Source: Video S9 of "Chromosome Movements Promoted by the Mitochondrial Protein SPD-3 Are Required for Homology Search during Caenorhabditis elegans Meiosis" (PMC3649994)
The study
The authors examine how chromosome ends move at the start of meiosis in the worm germ line, using mutants, RNAi and drug treatments, and test what mitochondria and cytoskeletal motors do in it.

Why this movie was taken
It is one of the sodium azide tests. Azide reversibly inhibits cytochrome c oxidase and depletes ATP. Young adults expressing SUN-1::GFP were kept in 5 mM azide for 10 minutes, then moved to plates and imaged immediately; an untreated control was filmed separately. One grey channel shows SUN-1::GFP, a protein of the inner nuclear envelope; in transition zone nuclei (early meiotic prophase) it also forms aggregates where chromosome ends attach. Live imaging of transition zone nuclei, with sections through the whole depth of the nuclei every 5 s for about 6 min; the methods give 1 µm spacing and maximum projections for tracking, and the frames are probably such projections. Printed clock 0 to 5 min 50 s. Scale bar 15 µm.

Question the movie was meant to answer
After this azide treatment, how do SUN-1::GFP aggregates look, and do they change position over time?

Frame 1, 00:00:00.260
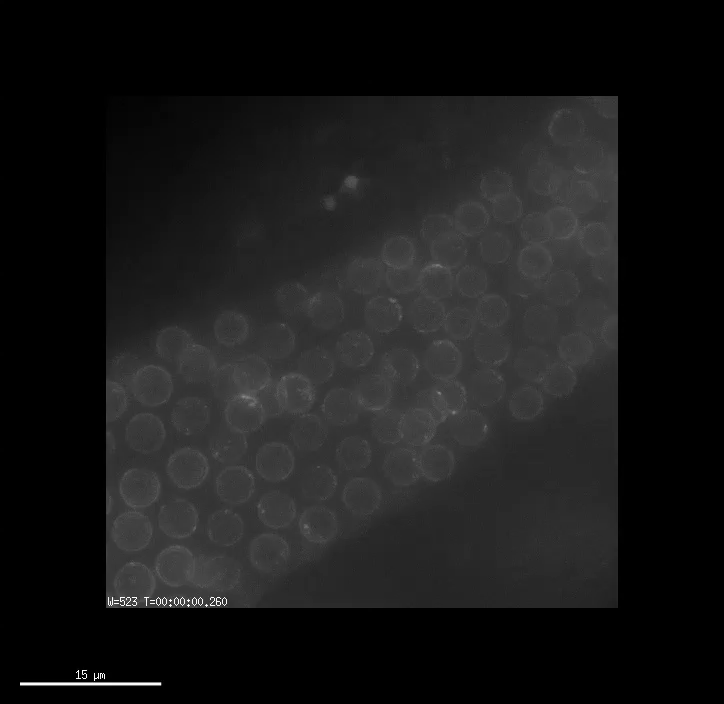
The gonad arm is packed with germ nuclei that sit in a shared cytoplasm, each outlined by SUN-1::GFP in its inner nuclear membrane. From other work, SUN-1 binds the outer-membrane KASH protein ZYG-12, which recruits dynein and so links the nucleus to microtubules. When a germ cell enters meiosis, one end of each chromosome, its pairing center, attaches to this bridge and SUN-1 gathers there. Small aggregates normally travel along the envelope, meeting and fusing into larger patches and separating again, while homologous chromosomes search for partners. Dynein burns ATP, so azide, by blocking respiration, tests whether this movement depends on the mitochondrial energy supply, though ATP loss also affects kinases and much else.

After ten minutes in azide, the nuclear envelopes look intact: nuclei are round, about 3.2 to 3.9 µm across, with a continuous SUN-1 rim. SUN-1 is concentrated in small foci in many mid-region nuclei and in brighter, elongated patches in a few. These aggregates are sparse and weak: in the untreated control, filmed separately, bright foci and patches dominate most nuclei of the field and stand out from their surroundings more than twice as strongly. More SUN-1 therefore seems to lie evenly in the rim here, so azide has probably reduced the aggregates before filming, although the two gonads may not show matching stages. Nuclei with even rims toward both ends of the field may lie outside the transition zone or have lost their aggregates. One frame cannot tell whether those that remain are moving.

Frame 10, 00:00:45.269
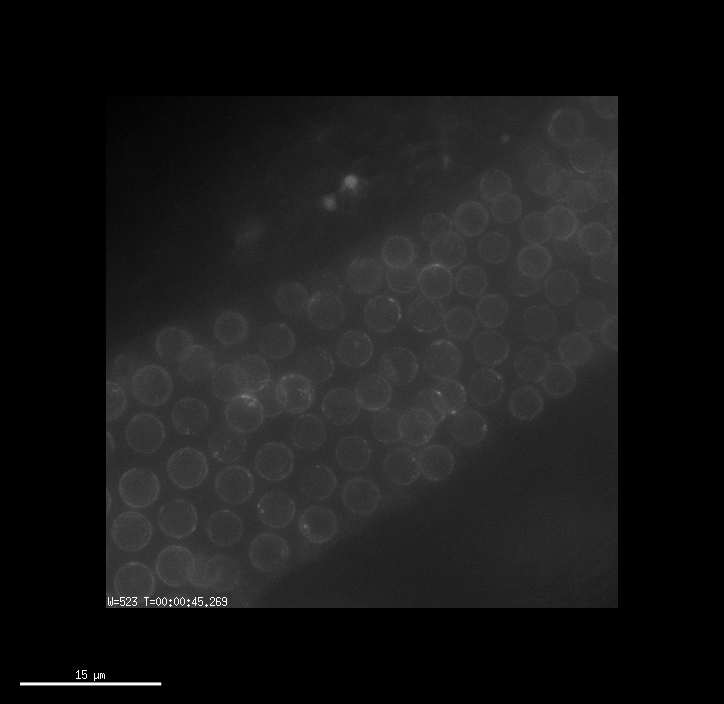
Over these 45 seconds, the SUN-1 aggregates hardly move. The two bright foci in neighbouring nuclei near the gonad edge, the focus on the outer side of the next nucleus and those in nuclei further along the arm all keep their places on the envelope to within about 0.1 µm, and I see no clear fusion or separation. In untreated worms, most aggregates move at 40 to 160 nm/s [PMC2991264], so at about 0.1 µm/s one would trace a path of several micrometres in this time. The brightest elongated patch in an upper mid-region nucleus looks shorter, and a few neighbours show more foci, but the opening images hold less fine detail, so I would not call this movement or new recruitment.

The remaining aggregates apparently persist without being driven. Probably dynein, short of ATP, no longer pulls the bridges along microtubules; it may even lock onto them, though lost microtubules or altered phosphorylation could also stall them. Embryos deprived of oxygen for 30 minutes already have sparser spindle and astral microtubules [PMC1343549], so microtubule loss is a real alternative. The nuclei stay round and in place, so the stillness is not explained by envelope collapse.

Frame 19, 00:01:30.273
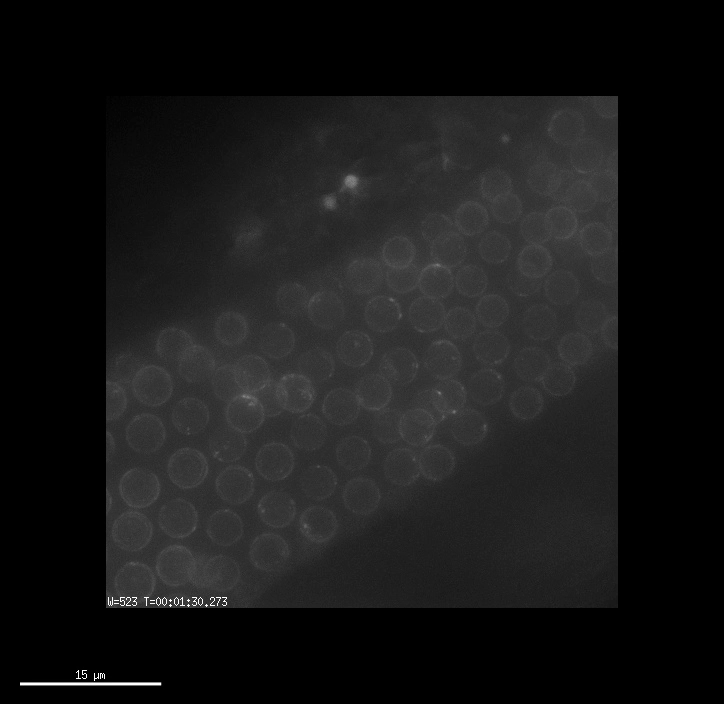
The SUN-1 aggregates stay stalled through a second 45 seconds, neither travelling along the envelope nor dispersing. The pair of foci on one mid-region nucleus keeps its spacing, the cap on a neighbouring nucleus stays at the same pole, and the elongated patches in two nuclei deeper in the arm neither split nor merge. Single foci brighten and dim in place, and a few appear or fade, which focus shifts can explain.

The aggregates also show no obvious passive drift. Loss of pulling alone might leave them free to wander slowly, so something probably still holds them: the attached chromosomes, crowding of bridge proteins, or dynein stuck on microtubules. SUN-1 not held this way would be expected to spread along the membrane, so its retention suggests that keeping an aggregate together, at least over this minute and a half, does not require continued movement. The movie cannot separate motor failure from azide's wider effects.

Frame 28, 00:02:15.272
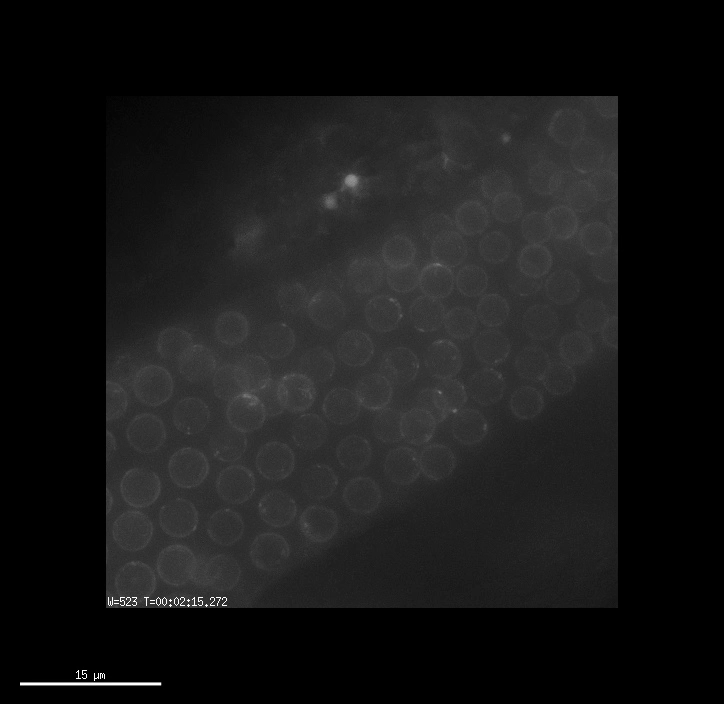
The SUN-1 aggregates remain stalled for a third 45 seconds, with no sign that transport is restarting. The two foci on the mid-region nucleus keep their places on its outer side, the cap stays at the same pole of its neighbour, and the elongated patches deeper in the arm neither travel, split nor merge. They do not make excursions and return during the interval either, so matching endpoints are not hiding back-and-forth movement. Most aggregates keep their strength relative to their own rims, so they are not generally dissolving. A few foci in nuclei toward the outer gonad edge lose about a fifth of theirs and blur in place; they are probably leaving focus, but could be releasing some SUN-1.

Azide inhibition is reversible and these worms have already left the drug, so energy supply has probably not yet recovered enough to drive the bridges. The mixture of single foci in some nuclei and patches in others may preserve part of the arrangement present when ATP ran low, though the movie did not record the stalling itself. Because the foci also hold their bearings around each rim, whole nuclei are not visibly rotating.

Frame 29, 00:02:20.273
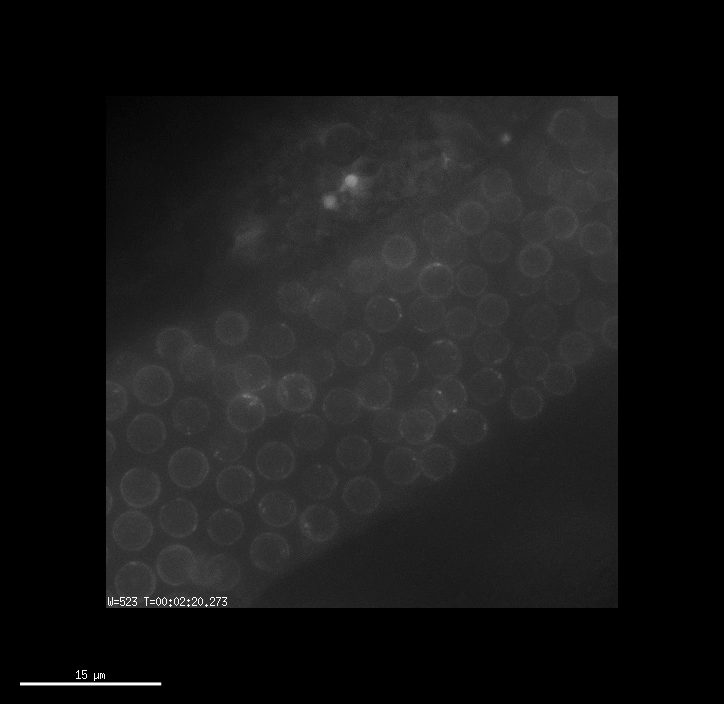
The SUN-1 aggregates make no visible step in these five seconds. At the untreated speed quoted earlier, a driven chromosome end could cover about half a micrometre, roughly an eighth of a nuclear diameter. Yet the paired foci on the mid-region nucleus, the cap on its neighbour and the patches deeper in the arm all stay in place. Over so short a gap each focus can be matched to itself with little doubt, so the stillness is unlikely to come from one aggregate replacing another.

Several nuclei along the upper gonad edge fade or sharpen together with the neighbouring somatic tissue, which indicates a change in focal depth rather than loss of SUN-1 from their envelopes. A few faint foci on nuclear faces change with it, so I would not read them as new attachments. The bridges probably remain short of usable motor force, with no sign yet of recovery.

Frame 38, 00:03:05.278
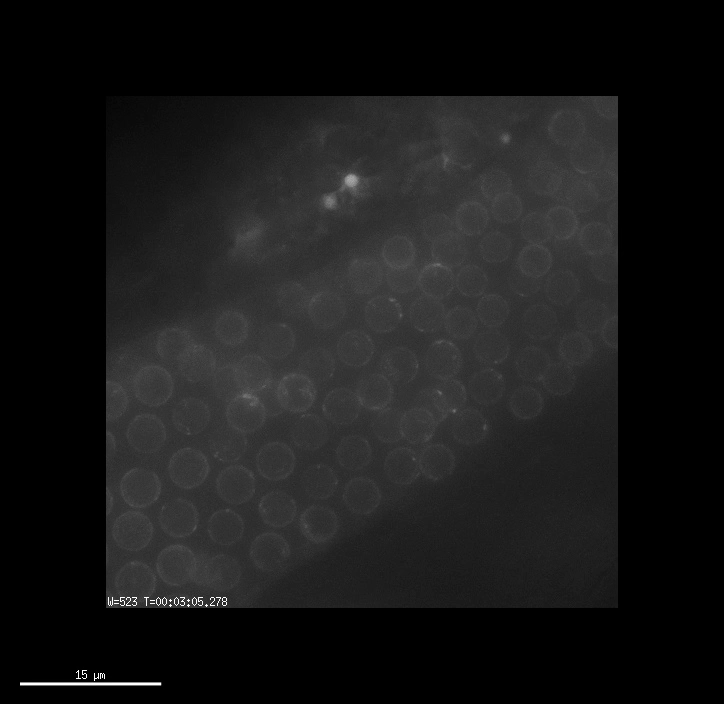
The SUN-1 aggregates stay stalled past three minutes, and no nucleus has visibly resumed transport. The paired foci, the cap on the neighbouring nucleus and the elongated patches deeper in the arm keep their places, with no clear fusion or splitting. One focus on a nucleus at the outer gonad edge looks brighter, but it stays at the same point on the rim, so depth or flicker explains this better than SUN-1 recruitment. At the untreated speed, a chromosome end would by now have traced more path than the roughly 11 µm circumference of its nucleus.

The aggregates' state also bears on azide's wider effects. In other work, SUN-1 aggregates form only with PLK-1 or PLK-2, and SUN-1 is phosphorylated through CHK-2 and PLK-2. SUN-1 that cannot be phosphorylated still aggregates, but in smaller clusters that keep moving at wild-type speed in the transition zone [PMC3591285]. The survival of aggregates here therefore does not rule out lost kinase activity, and their weakness compared with the untreated control could even be a sign of it. Loss of SUN-1 phosphorylation alone would not be expected to stop them, however, so a failure of force production, at dynein or its microtubules, remains the likelier cause of the stall.

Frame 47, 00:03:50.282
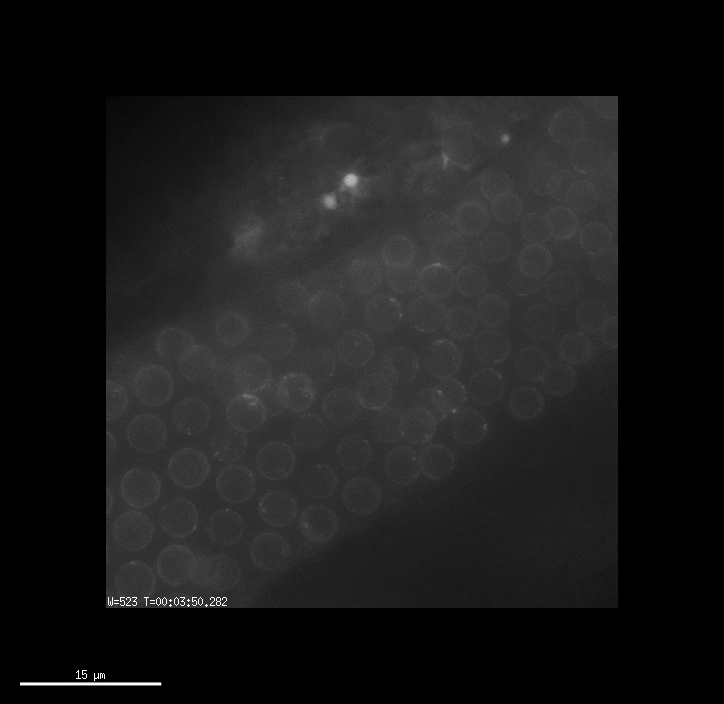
The SUN-1 aggregates stay stalled through nearly four minutes, with no nucleus visibly restarting transport. The paired foci on the mid-region nucleus keep their spacing, the cap on its neighbour stays at the same pole, and the patches deeper in the arm show no clear splitting or merging. Two changes look like shifts in depth: several foci stand out more clearly on one mid-region nucleus as an overlapping nucleus fades, and the outer-edge focus that had brightened by 3:05 is dimmer again at the same point, supporting the earlier reading that it had not recruited SUN-1.

The stall is shared by all the nuclei with traceable aggregates. Because germ nuclei open onto a common cytoplasm, ATP can probably diffuse between them, so recovery might be expected to restart neighbours at roughly similar times. Seeing none move suggests that usable energy remains low across this stretch of gonad, although lasting microtubule damage could also delay a restart.

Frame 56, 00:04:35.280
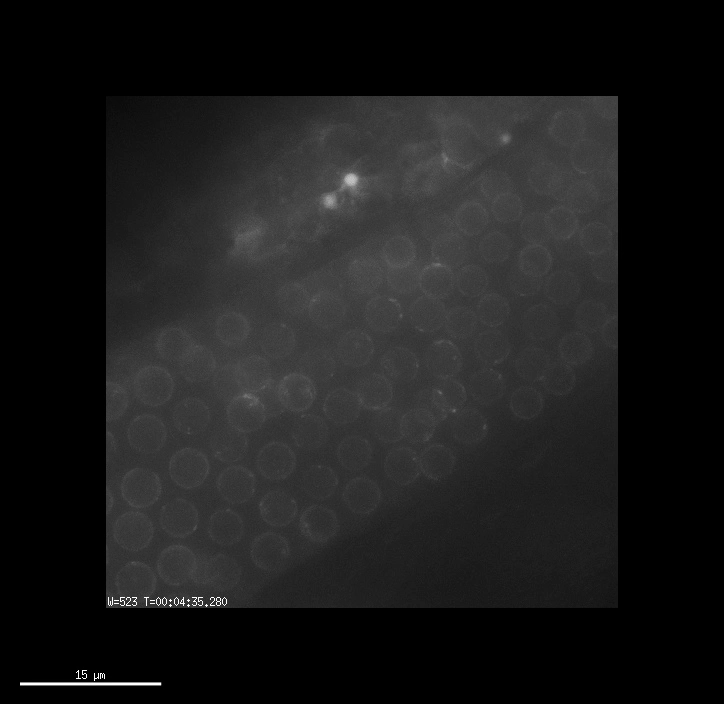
The SUN-1 aggregates stay stalled past four and a half minutes, and transport has not visibly restarted. The paired foci and the neighbouring cap keep their places, as do the foci at the edges of nuclei further along the arm. The brightest elongated patch looks softer and more compact, but it remains at the same pole and varies in sharpness along with nearby rims, so a depth change explains this better than fusion or loss of SUN-1.

Small foci are as still as large patches. If the aggregates were simply floating in the membrane, the small ones should wander more. By eye, clear foci have shifted less than about half a micrometre since the start, which would put their diffusion near or below 0.0002 µm²/s, hundreds of times slower than typical free inner-membrane proteins. This strengthens the case for tethering, probably through chromosomes, cytoskeleton or both, but does not identify the anchor.

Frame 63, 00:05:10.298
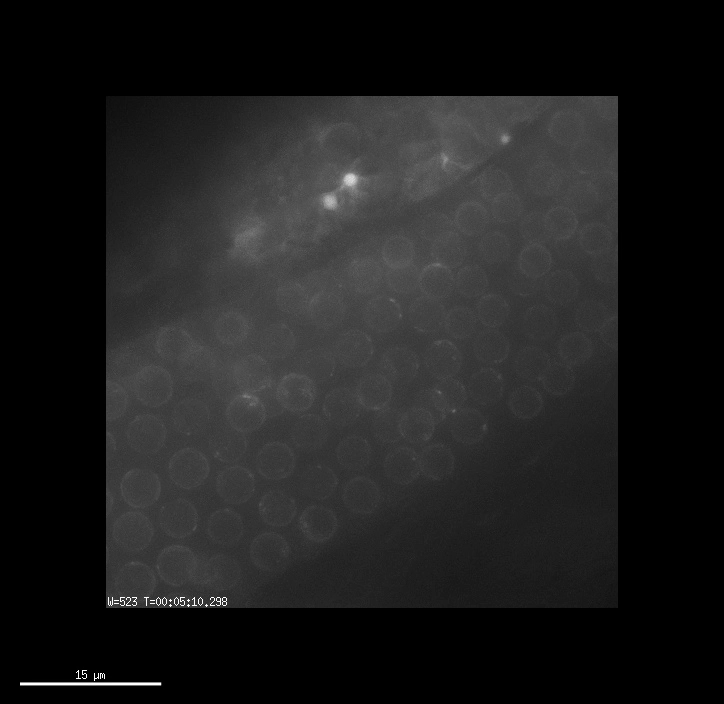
The SUN-1 aggregates remain stalled past five minutes, and no nucleus restarts transport. The paired foci on the mid-region nucleus, the focus at the gonad edge and the arc of SUN-1 on a nucleus higher in the arm all keep their places. The brightest patch, which had looked softer and more compact, again shows its elongated, streaky form at the same pole, so the earlier change was one of depth. A few small foci appear on nuclei whose rims are also changing sharpness, so they need not be new attachments.

The elongated patches do not round up. If a patch were a freely mixing, fluid cluster, it might be expected to relax toward a compact shape over minutes. It may instead be several chromosome-end attachments held side by side, each kept in place by its chromosome or by the cytoskeleton. This resolution cannot count those attachments, and the stall still does not separate dynein failure from azide's other effects.

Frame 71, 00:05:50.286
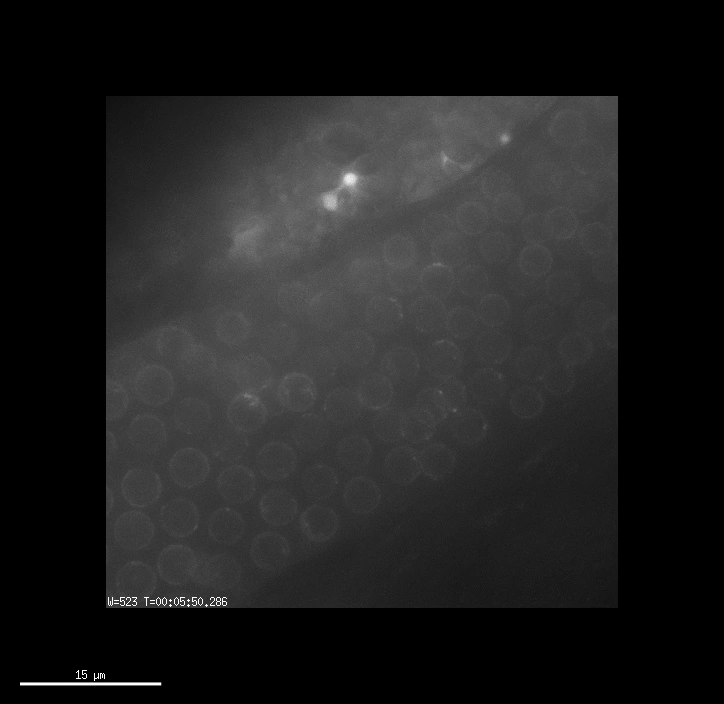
The surviving SUN-1 aggregates end the movie where they began, not visibly transported. Over these last 40 seconds, the elongated patch and the streaks on the neighbouring nucleus keep their poles. The cap, the arc higher in the arm and the focus at the gonad edge also stay in place, with no clear fusion or splitting. Rims near the upper gonad edge become harder to see as the neighbouring somatic tissue brightens and spreads haze over them, so this is not evidence of SUN-1 loss.

Across nearly six minutes, clear foci shift less than about 0.35 µm, and most keep their strength relative to their own rims, so what SUN-1 remains gathered stays gathered while transport is stalled. In the untreated control, filmed the same way, the aggregates rearrange within 45 seconds, so the stall belongs to the treated worms and is not simply the cost of imaging. Aggregates there are also far more prominent, so azide probably weakened clustering as well as stopping movement. The paper's worms depleted of dynein heavy chain by RNAi keep prominent aggregates that still creep, which suggests that dynein failure alone may not explain the smaller clusters here; RNAi is slow and incomplete, so this is only a guide. Depleted ATP starving dynein remains the simplest explanation of the stall, but ATP, chromosome ends and recovery were not observed.

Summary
In early meiosis, each chromosome attaches one end to the nuclear envelope. From other work, SUN-1 in the inner membrane binds ZYG-12 in the outer membrane, which recruits dynein. This bridge lets microtubule forces move chromosome ends while homologs search for partners, and SUN-1 gathers where they attach. Azide blocks respiration and so should deprive dynein of ATP.

In these azide-treated worms, SUN-1 formed sparse, mostly small foci and a few elongated patches on round, intact envelopes at 0:00, far less prominent than in the untreated control. By 0:45 the traceable aggregates had barely moved. They held their positions through 1:30, 3:05 and 4:35, and still did so at 5:50, with no clear fusion, splitting or restart. Nuclei neither rotated visibly nor rearranged. Germline rims and foci dimmed gradually and together, as bleaching or focal drift would do, while most foci kept their strength relative to their rims. Azide therefore probably reduced SUN-1 clustering before filming began and stopped the movement of what remained. ATP-starved dynein is the simplest explanation of the stall, but microtubule loss could also cause it; altered phosphorylation might explain the smaller clusters.

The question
After azide, SUN-1::GFP aggregates are fewer, smaller and weaker than in untreated worms, with more SUN-1 spread evenly around the rim, and those that remain change position little if at all. Clear ones shift less than about 0.35 µm in nearly six minutes. In the untreated control the pattern rearranges within 45 seconds. The frames at 0:00, 1:30, 3:05, 4:35 and 5:50 show this best, through the paired foci on one mid-region nucleus, which stay about 1.9 µm apart, and the bright patch that keeps its pole. The five-second step at 2:15 to 2:20 agrees.

The movie answers the descriptive question clearly for bright aggregates, less so for faint ones, which flicker with focus. It does not show the aggregates shrinking, identify the cause or show recovery, and the two gonads may differ in stage.

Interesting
1. Azide seems to weaken clustering as well as stop movement, whereas dynein heavy chain RNAi worms keep prominent aggregates. Non-phosphorylatable SUN-1 forms smaller aggregates that still move [PMC3591285], so azide may combine lost phosphorylation with lost force. I am confident of the stillness and the weak aggregates, but their causes are guesses. Film the same gonad before and during azide, stain for phosphorylated SUN-1 and pairing-center proteins, and check microtubules.

2. Nuclei at one end of the field are larger, about 3.9 µm against 3.2 µm at the other, from early to late in the movie. This could reflect germ cell stage or swelling before filming; there is no swelling during it. The difference looks real, though the gonad's direction is not given. Measure nuclear volumes along treated and untreated gonads with stage markers.

3. The somatic tissue beside the gonad brightens about 2.6-fold from 0:00 to 5:50 while germline signal fades. Focal drift may contribute, but the light also spreads as haze, and somatic tissue beside the untreated gonad dims instead, so emission may truly rise. Gut granules can brighten under blue light and spread fluorescence around them [PMC12610399]; a metabolic cause is possible, with low confidence. Image worms without GFP at fixed depth with and without azide, alongside an ATP sensor.

